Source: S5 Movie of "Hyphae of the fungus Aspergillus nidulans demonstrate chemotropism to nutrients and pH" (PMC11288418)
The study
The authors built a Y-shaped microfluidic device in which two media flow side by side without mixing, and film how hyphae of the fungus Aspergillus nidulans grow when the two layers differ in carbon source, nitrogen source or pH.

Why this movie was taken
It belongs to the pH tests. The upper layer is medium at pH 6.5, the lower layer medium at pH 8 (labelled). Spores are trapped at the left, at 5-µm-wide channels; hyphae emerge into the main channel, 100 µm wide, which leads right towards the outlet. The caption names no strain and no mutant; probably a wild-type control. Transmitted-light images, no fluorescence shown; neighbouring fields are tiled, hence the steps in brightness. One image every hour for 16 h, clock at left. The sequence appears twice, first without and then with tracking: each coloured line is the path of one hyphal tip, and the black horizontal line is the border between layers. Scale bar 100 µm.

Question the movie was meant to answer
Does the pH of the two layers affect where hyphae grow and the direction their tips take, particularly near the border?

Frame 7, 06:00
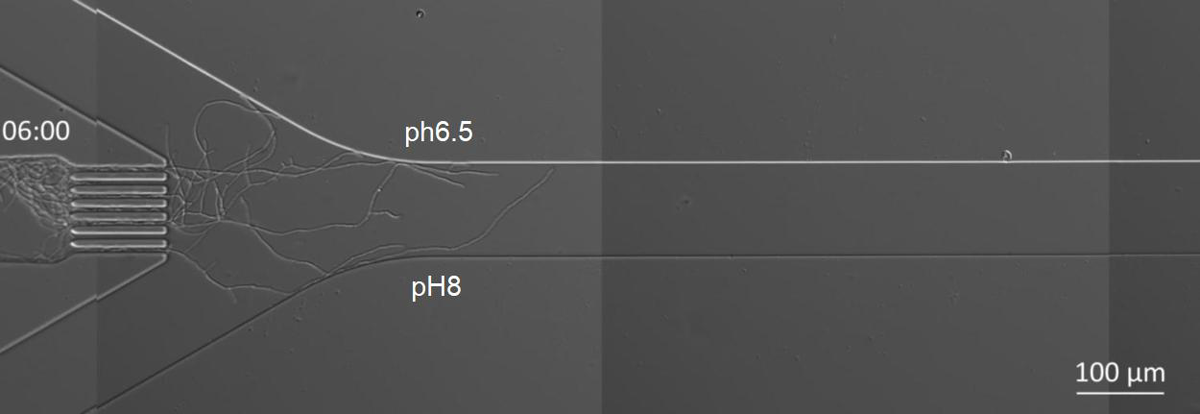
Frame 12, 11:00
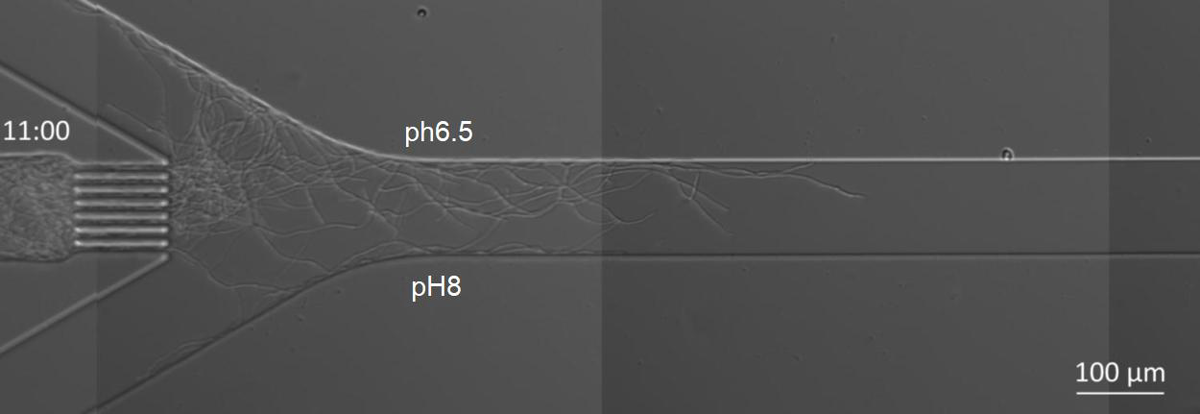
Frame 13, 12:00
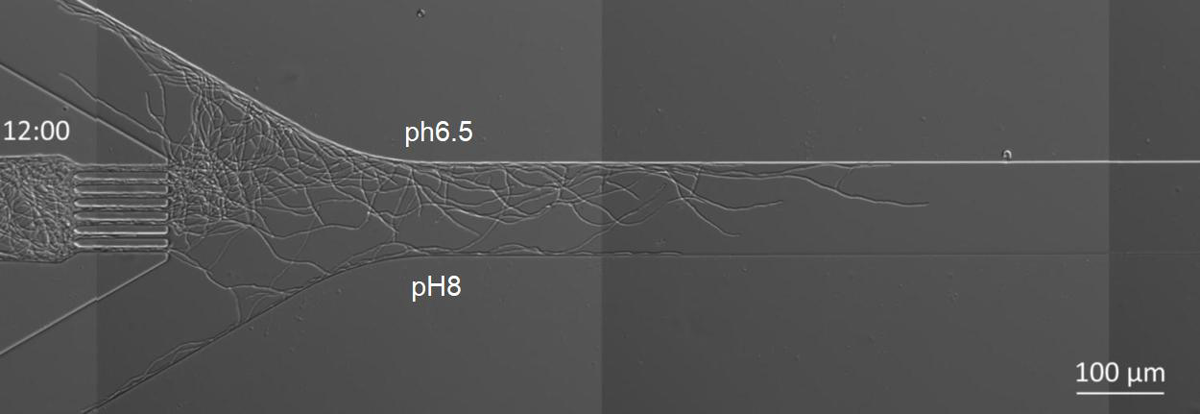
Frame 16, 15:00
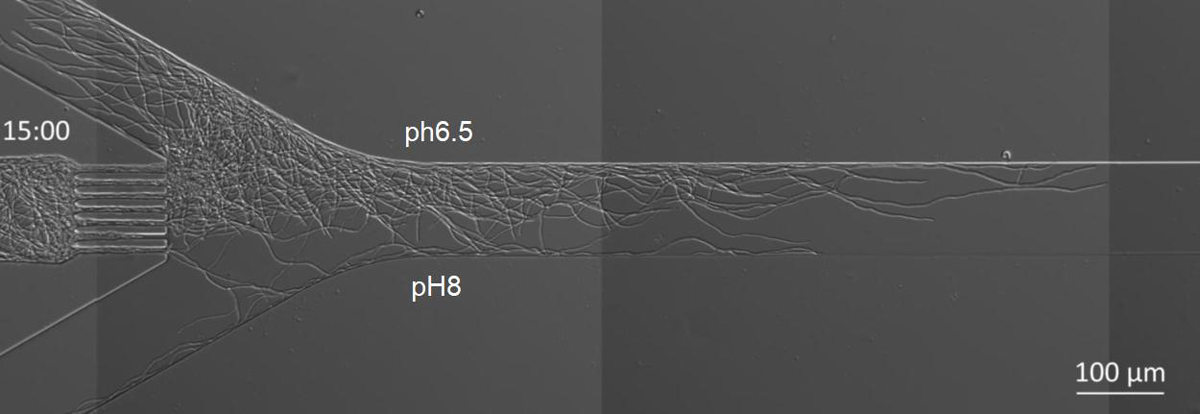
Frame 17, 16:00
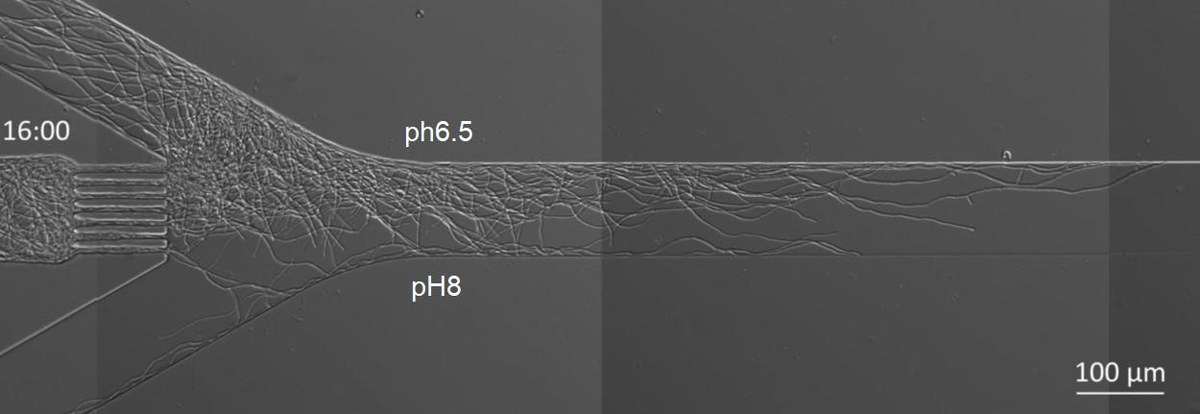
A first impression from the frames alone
Fast extension but little branching in pH 8: the two outputs of polarity appear to separate. Frames: hyphae that entered pH 8 by 0000-06:00 keep only a few branches through 16:00, although a pH 8 wall hypha still gains about 50-60 µm per hour. Hyphae of similar age on the pH 6.5 side become a dense mat. Age alone therefore does not explain the sparseness. Established: branching needs a new polarity site behind the apex, whereas extension uses an existing vesicle supply. Inference: alkaline medium may raise the threshold for starting a new site more than it slows an existing one, so the side bias would come more from where branches form than from where tips turn. Limits: one colony, no branch counts, and the denser side amplifies itself.

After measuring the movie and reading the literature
PH 8 side sparse; branching block not shown
In one colony the pH 8 side stays sparse while the pH 6.5 side becomes a mat, but one pH 8 thread made all five securely counted pH 8 branches, branch counts on the two sides do not differ beyond chance, and tip speeds overlap, so a specific block of branching at pH 8 is not shown.

A fungal colony fills space by lengthening tips and by starting new ones. The first reader proposed that pH 8 mainly affects the second: old hyphae lie bare while a tip there still runs. The tests this needs (uniform-pH chambers, replicate colonies, polarity markers, pacC or pal mutants at pH 8) are not available, so the cause is untested.

What is seen, in one colony: the pH 8 junction began with more measured hyphal length (377 v 101 µm) and ended with half as much (1586 v 3026 µm); between 5 and 9 h it grew at 0.065 against 0.22 per hour. One hypha crossing to the pH 8 wall makes no branch of its own in 16 h. Two of two hyphae that climb into pH 6.5 branch at or above the border first, their lower parts being bare or nearly so. These favour a local effect.

Other counts speak against a branching block. One of the three early lower hyphae makes five branches on 154 µm in pH 8 by 9 h, and the pH 8 wall leader branches within about 1-2 h of laying that stretch. Over all traceable early segments, pH 8 has 5-6 branches on 623 µm and pH 6.5 has 6-8 on 487 µm: lower, but P is 0.16-0.34, and branches of one hypha are not independent.

Speed does not decide it. Late pH 6.5 leaders run at 69 and 80 µm/h, against 52 and 29 for two pH 8-side tips; yet two early pH 6.5 tips run at only about 33-53, within the pH 8 range (positions). So neither 'extension spared' nor 'extension slowed' is established.

None of the five other movies contains pH 8. In S6, pH 6.5 is the disfavoured layer beside pH 4 and holds long bare crossing hyphae, so bare hyphae are not peculiar to alkali.

The paper plots the coverage gap (S3B) and shows similar uniform plates at pH 6.5 and 8 (S3A); it counts branches only for glucose. Branching per length is known to vary with pH in A. niger, in the acid range.

My inference, about even odds: tips leave pH 8 (two of three early lower hyphae do) and compounding on the pH 6.5 side does the rest. Against it, the threefold early difference in junction growth may include a real local loss of branching, though inflow from the uncounted plume confounds it. The finding is therefore mostly the known coverage gap, with a possible but unproven branching component.

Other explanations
1. Selective block of new polarity sites at pH 8 with extension spared (about 15%). For: B bare for 16 h, C and E bare or nearly so to frame 10; branches at or above the border on 2 of 2 crossing hyphae; tip speeds overlap. Against: A, 3.2 branches per 100 µm in pH 8; early branch on the pH 8 leader; count not significant; plates at pH 8 normal.
2. General slowing at pH 8 of tips and branches (about 15%). For: late leaders 52 and 29 v 69 and 80 µm/h; slower side branches. Against: early pH 6.5 tips about 33-53 µm/h overlap the pH 8 tips; leaders chosen from unequal numbers of tips.
3. Nutrient shortage secondary to pH (about 10%): proton-coupled uptake or precipitation at pH 8. For: nitrate and phosphate medium, pH set with HCl or KOH; paper finds less branching without C or N. Against: normal pH 8 plates. Untested.
4. Side-seeding, plume inflow, geometry (about 5%). For: most early hyphae leave the channel mouths into the upper plume. Against: junction length began larger on the pH 8 side.
5. Detection (about 5%): faint, out-of-focus or wall-hugging branches missed, which would lower pH 8 counts.

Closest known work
Nearest: PMC11288418 (source; opened). Same movie, coverage gap plotted; less branching without carbon or nitrogen described. Left as new: only a small, non-significant branch count for pH 8 v 6.5.
PMC3679960 (opened, passages): A. niger; hyphal growth unit length falls from initial pH 4 to 5, so branching per length depends on pH; other species, acid range, culture averages. The values above pH 5 could not be retrieved.
PMC10128062 (opened, passages): Fusarium, pH and chemotropism; no branching at pH 8 in the passages seen.
PMC8480888 (opened, passages): tip speed and branching in microchannels; no pH comparison seen.
PMC8304098 (opened, passages): Ashbya, RIM101 loss reduces radial growth at pH 7.5-8.5.
PMC7761569 (abstract only): A. niger kexB mutant hyperbranching depends on pH.
Eight searches in open literature found no wild-type A. nidulans branch count at pH 8 v 6.5; the search is limited.

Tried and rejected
My own first reading, that pH 8 tips are clearly slower, was withdrawn: early pH 6.5 tips (about 33-53 µm/h) overlap the pH 8 tips, and leaders are a selected sample. Automatic tip or branch detection in the mat: crossings make it meaningless after frame 10, so early cohorts were traced by hand, without blinding. Drift at most 1.2 px. Frame 12 is out of focus and not relied on. The second half of the file repeats the first, so is no replicate. The diagonal across hypha B was not counted as B's branch: it starts at A in frame 9. S1-S4 change nutrients, not pH.

